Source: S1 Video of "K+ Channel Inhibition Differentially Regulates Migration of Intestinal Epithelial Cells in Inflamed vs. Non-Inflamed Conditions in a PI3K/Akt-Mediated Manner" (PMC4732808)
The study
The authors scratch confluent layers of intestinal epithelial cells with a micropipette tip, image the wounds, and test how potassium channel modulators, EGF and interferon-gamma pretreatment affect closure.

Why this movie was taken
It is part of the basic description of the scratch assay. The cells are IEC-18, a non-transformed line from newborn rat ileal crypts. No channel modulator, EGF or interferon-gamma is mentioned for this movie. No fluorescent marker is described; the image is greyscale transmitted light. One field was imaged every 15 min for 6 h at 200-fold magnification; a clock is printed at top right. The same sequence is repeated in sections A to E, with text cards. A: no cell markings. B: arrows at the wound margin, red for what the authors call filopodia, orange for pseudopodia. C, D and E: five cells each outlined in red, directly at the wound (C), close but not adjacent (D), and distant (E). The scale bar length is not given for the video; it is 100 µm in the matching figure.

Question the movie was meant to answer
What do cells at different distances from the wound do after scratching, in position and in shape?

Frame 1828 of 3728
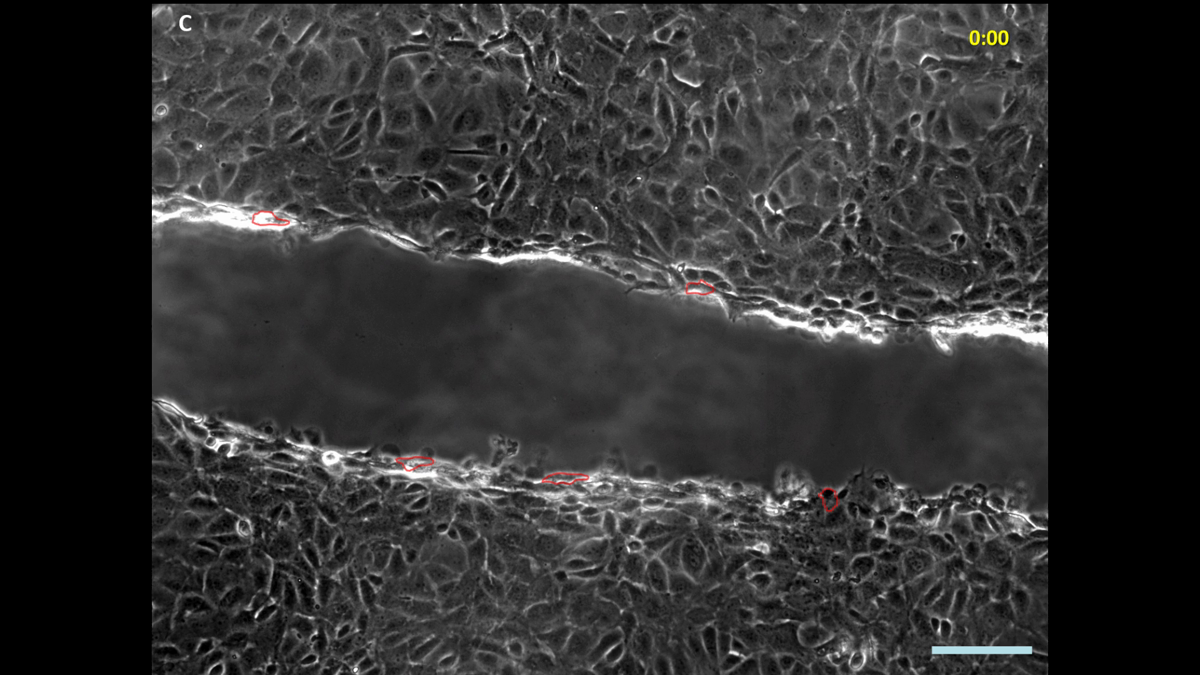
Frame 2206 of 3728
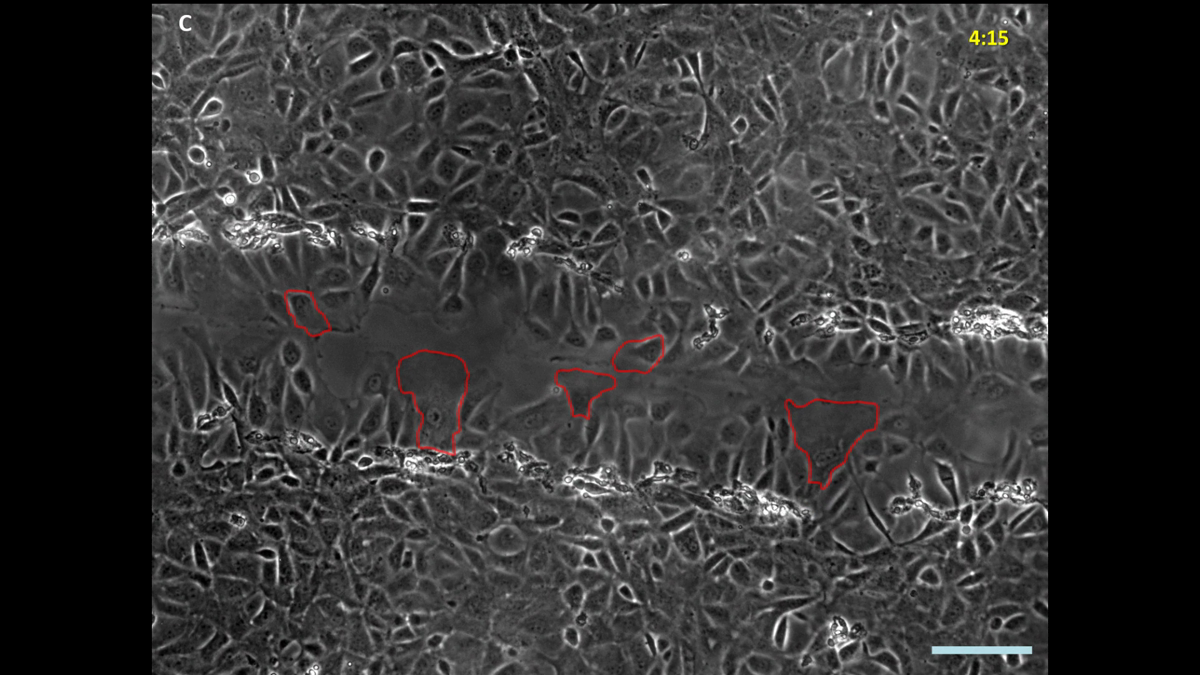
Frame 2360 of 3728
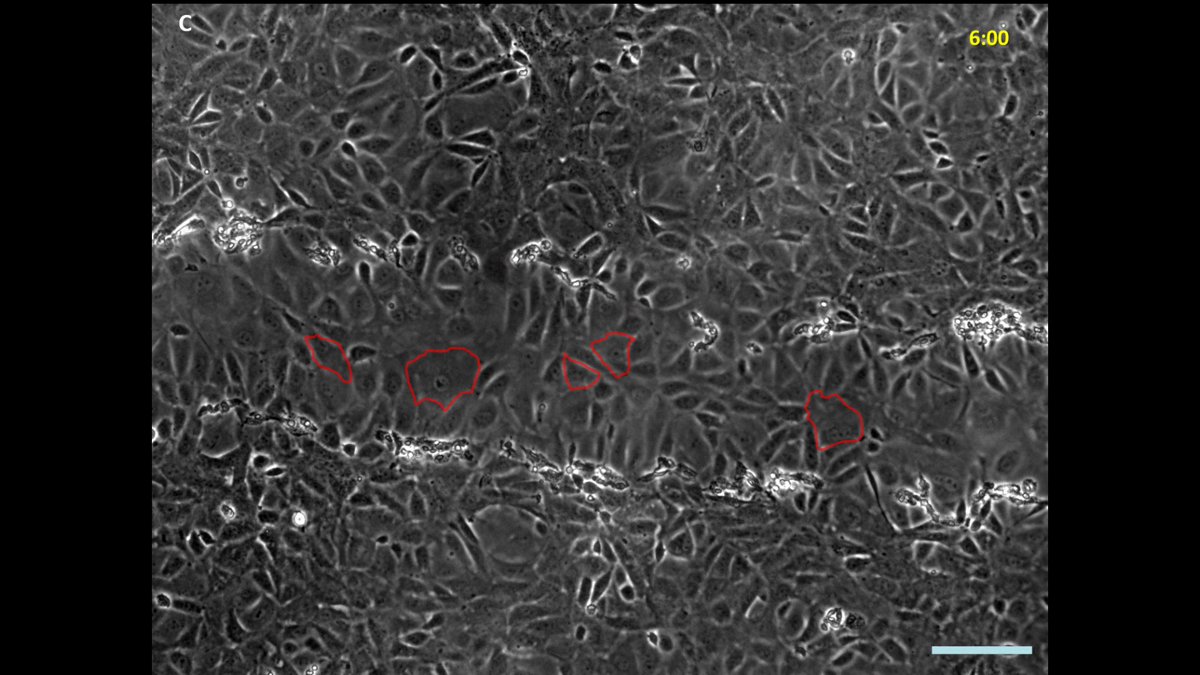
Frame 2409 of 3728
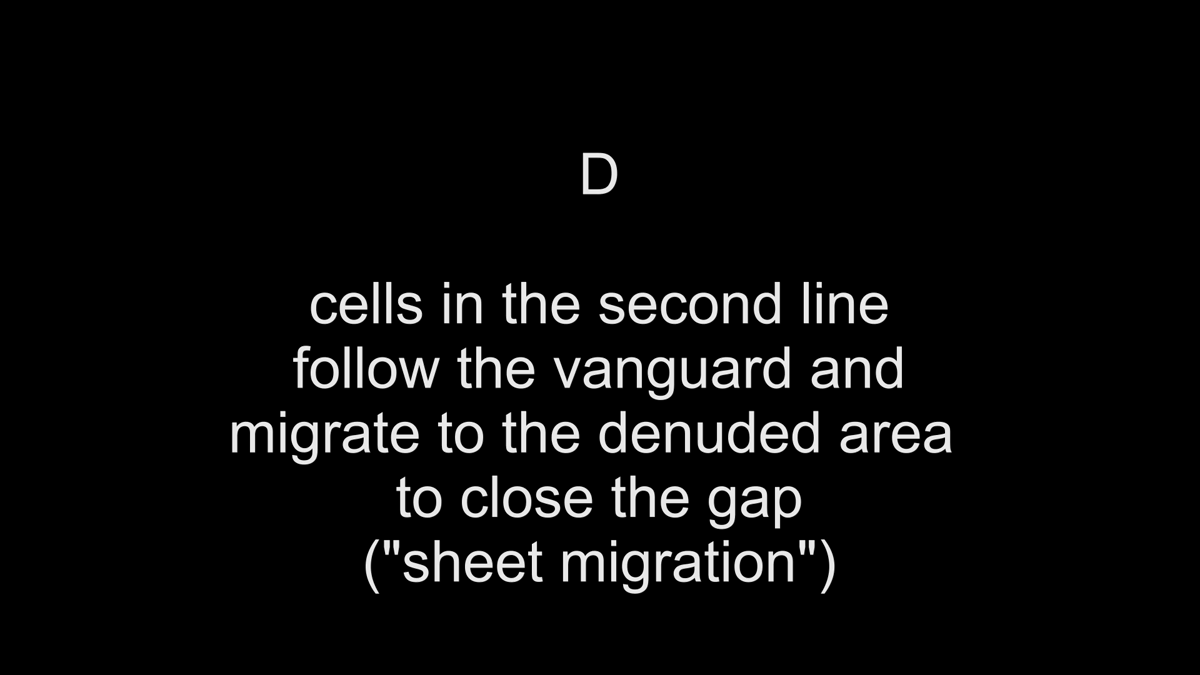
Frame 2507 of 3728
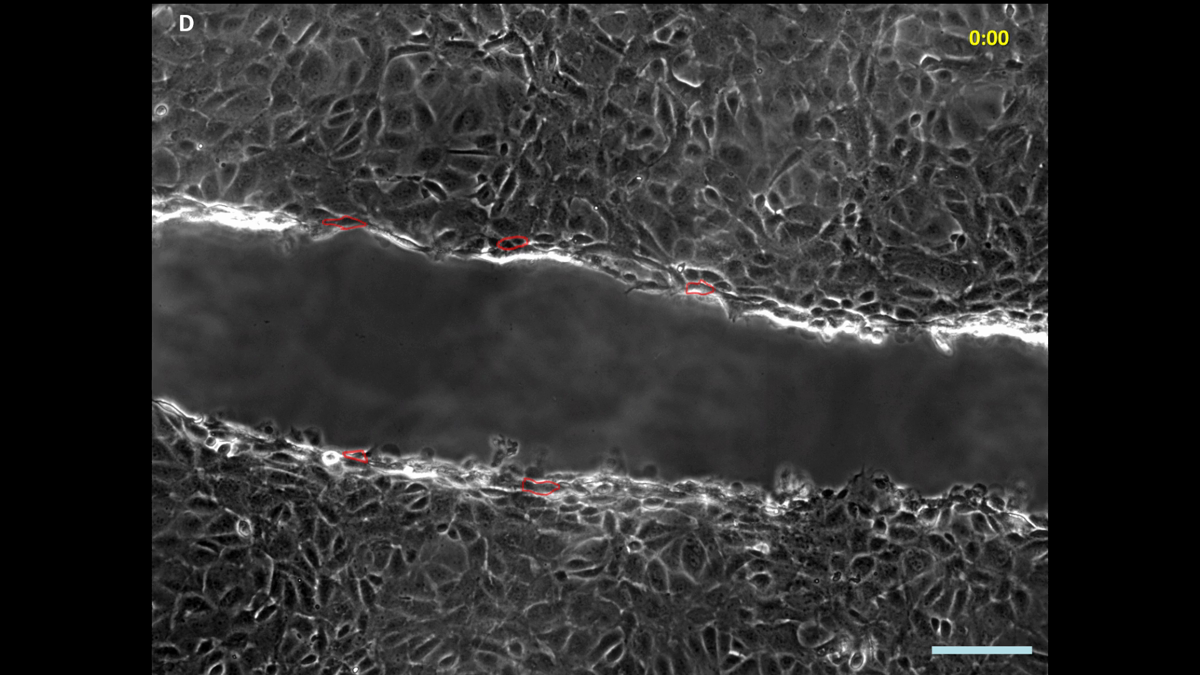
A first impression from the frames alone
Upper margin cells also travel along the wound, in opposite directions, converging on its middle. Seen: from 0:45 to 6:00 the left upper outline shifts roughly 40 µm and the right upper outline roughly 75 µm along the wound (100 µm bar assumed, read from contact sheets), toward each other and toward the nucleus-poor middle stretch. The three lower outlines advance mostly straight, with small lateral shifts. The right upper cell ends almost touching a cell from the opposite front. Opposite directions argue against stage drift. Inference: cells may steer toward remaining free space, toward pull from faster neighbours, or toward cells of the opposing front. Closure depth alone would miss this component.

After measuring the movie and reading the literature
Two edge cells drift sideways, without wider pattern
Two of the marked wound-edge cells really slide sideways toward each other as the scratch closes, but tracking points along both edges of this one wound shows sideways motion going both ways in short patches, with no detected overall pull toward the middle.

In this movie a scratched IEC-18 layer closes over 6 h. The first reader saw the two outlined cells of the upper margin move along the wound toward each other and suggested steering toward free space, neighbours or the opposing front.

Limits first: one field, no other movie, no marker or perturbation, and no manual track of every nucleus. Cause is untested.

The motion is real, in 2 of 2 outlined upper cells. From 0:45 to 6:00 they shift +57 and -76 px along the wound, against -5 to +8 px for the three lower cells (about 1 µm per px). Close-ups show the same cells throughout, and drift is too small and cannot have two signs. The right cell advances until about 3:15, then swings from 16 to 83 degrees off the wound normal as the fronts close ahead of it. No other outlined margin cell turns like this: 1 of 10.

The general reading was not supported when tested. Optical flow on the unmarked sequence recovers most outlined cells, mostly underestimated, with one clear failure. Of 120 reliable points at 3-5 h, 32 moved more than 10 px sideways; 8 of 16 in the upper front and 5 of 16 in the lower went toward the middle of the last gap. Band averages are near zero with no trend along the wound. Sideways motion has similar size and patch length in both fronts, so the contrast between upper and lower cells reflects which five were outlined. Sideways speed follows neither gap-width gradient nor front slope.

Evidence the other way: both cells agree in sign with the local gap gradient, and the right cell's timing fits a blocked path. Yet the gradient was the same before 3 h, when they moved little sideways. My gap map misses some free space at far right, and an effect of one quarter of the lateral RMS would be found in only 29% of trials. A weak or purely local rule therefore remains open.

The most likely account (inference) is ordinary mixed motion of a free epithelial edge, with two inward patches happening to be marked. The paper does not report the component: it measures area, and Fig 1C shows two lower cells; Figs 2-4, S1 and S2 plot no direction. Splitting velocity into parts toward and parallel to the wound is established (PMC4109844). What is left is one example of a cell turning along the seam.

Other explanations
1. A leading cell blocked by the opposite front turns into the remaining gap (contact inhibition or open-space attraction). About 50% for the right cell, about 20% as a rule for this edge. For: timing of its turn, last gap at about x 350-550. Against: sharp turn in 1 of 10 outlined cells, no relation over both fronts. Also against: the gap gradient at both cells was already the same before 3 h (+0.13, -0.09) when they moved little sideways (+1.0, -0.1 px per 15 min), so the gradient alone does not explain the turn; contact was not scored cell by cell.
2. Tilt or curvature of the margin, about 10% as main cause. For: the 7-degree tilt adds about 15 px to the left cell's along-wound shift. Against: the right cell's late motion is almost purely along the wound; front slope does not predict lateral motion.
3. Pull by the opposing front or by faster neighbours: untested, under 10%. The lower cell that the right upper cell ends beside shifts only +8 px along the wound.
4. Stage drift or outline switching: under 3% for 0:45-6:00.

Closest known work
NEAREST, opened: PMC4109844, wound-healing monolayers; defines directionality as speed toward the wound edge over speed parallel to it, and treats a large parallel part as noisier, non-closing motion. Same: the along-wound component is an established measure. Differs: other cells, HGF/SF, no report in the passages read of single cells converging along a seam. Left as new: only the IEC-18 example, and one sharp turn.
PMC4510701 (opened): gap curvature governs edge speed and force direction, including forces parallel to the edge; shaped gaps.
PMC3167843 (opened): leading and submarginal trajectories in denuded and scratched sheets; free space is enough to start movement.
PMC13290391 (opened): persistence at a free edge, traction split perpendicular and parallel to it; edge tractions commonly pull into free space.
PMC7996888 (opened): tracks margin pseudo-particles in phase-contrast scratch assays.
PMC7075903 (abstract only): swirl-like velocity correlations in monolayers.
Attraction to unfilled space ("kenotaxis") is recalled; two searches did not find the original paper.

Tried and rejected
Phase correlation for drift: regions disagree because cells move; only an upper bound of about 10 px. Gap map from local texture: noisy, misses free space at far right at 3 h. Gap gradient at 40 and 100 px and front normal, with circular-shift null: no relation; without the two cells the upper r is -0.08 and 0.02. A binucleate upper cell moving right, away from the last gap, was first used as a counter-example; free space was still visible near it, so it argues only against convergence on the middle, not against steering to nearby space. In the lower front fewer bins move toward the gap than away (6 of 20 and 5 of 20), so a weak outward bias there is possible. Manual tracking of every nucleus was not done.

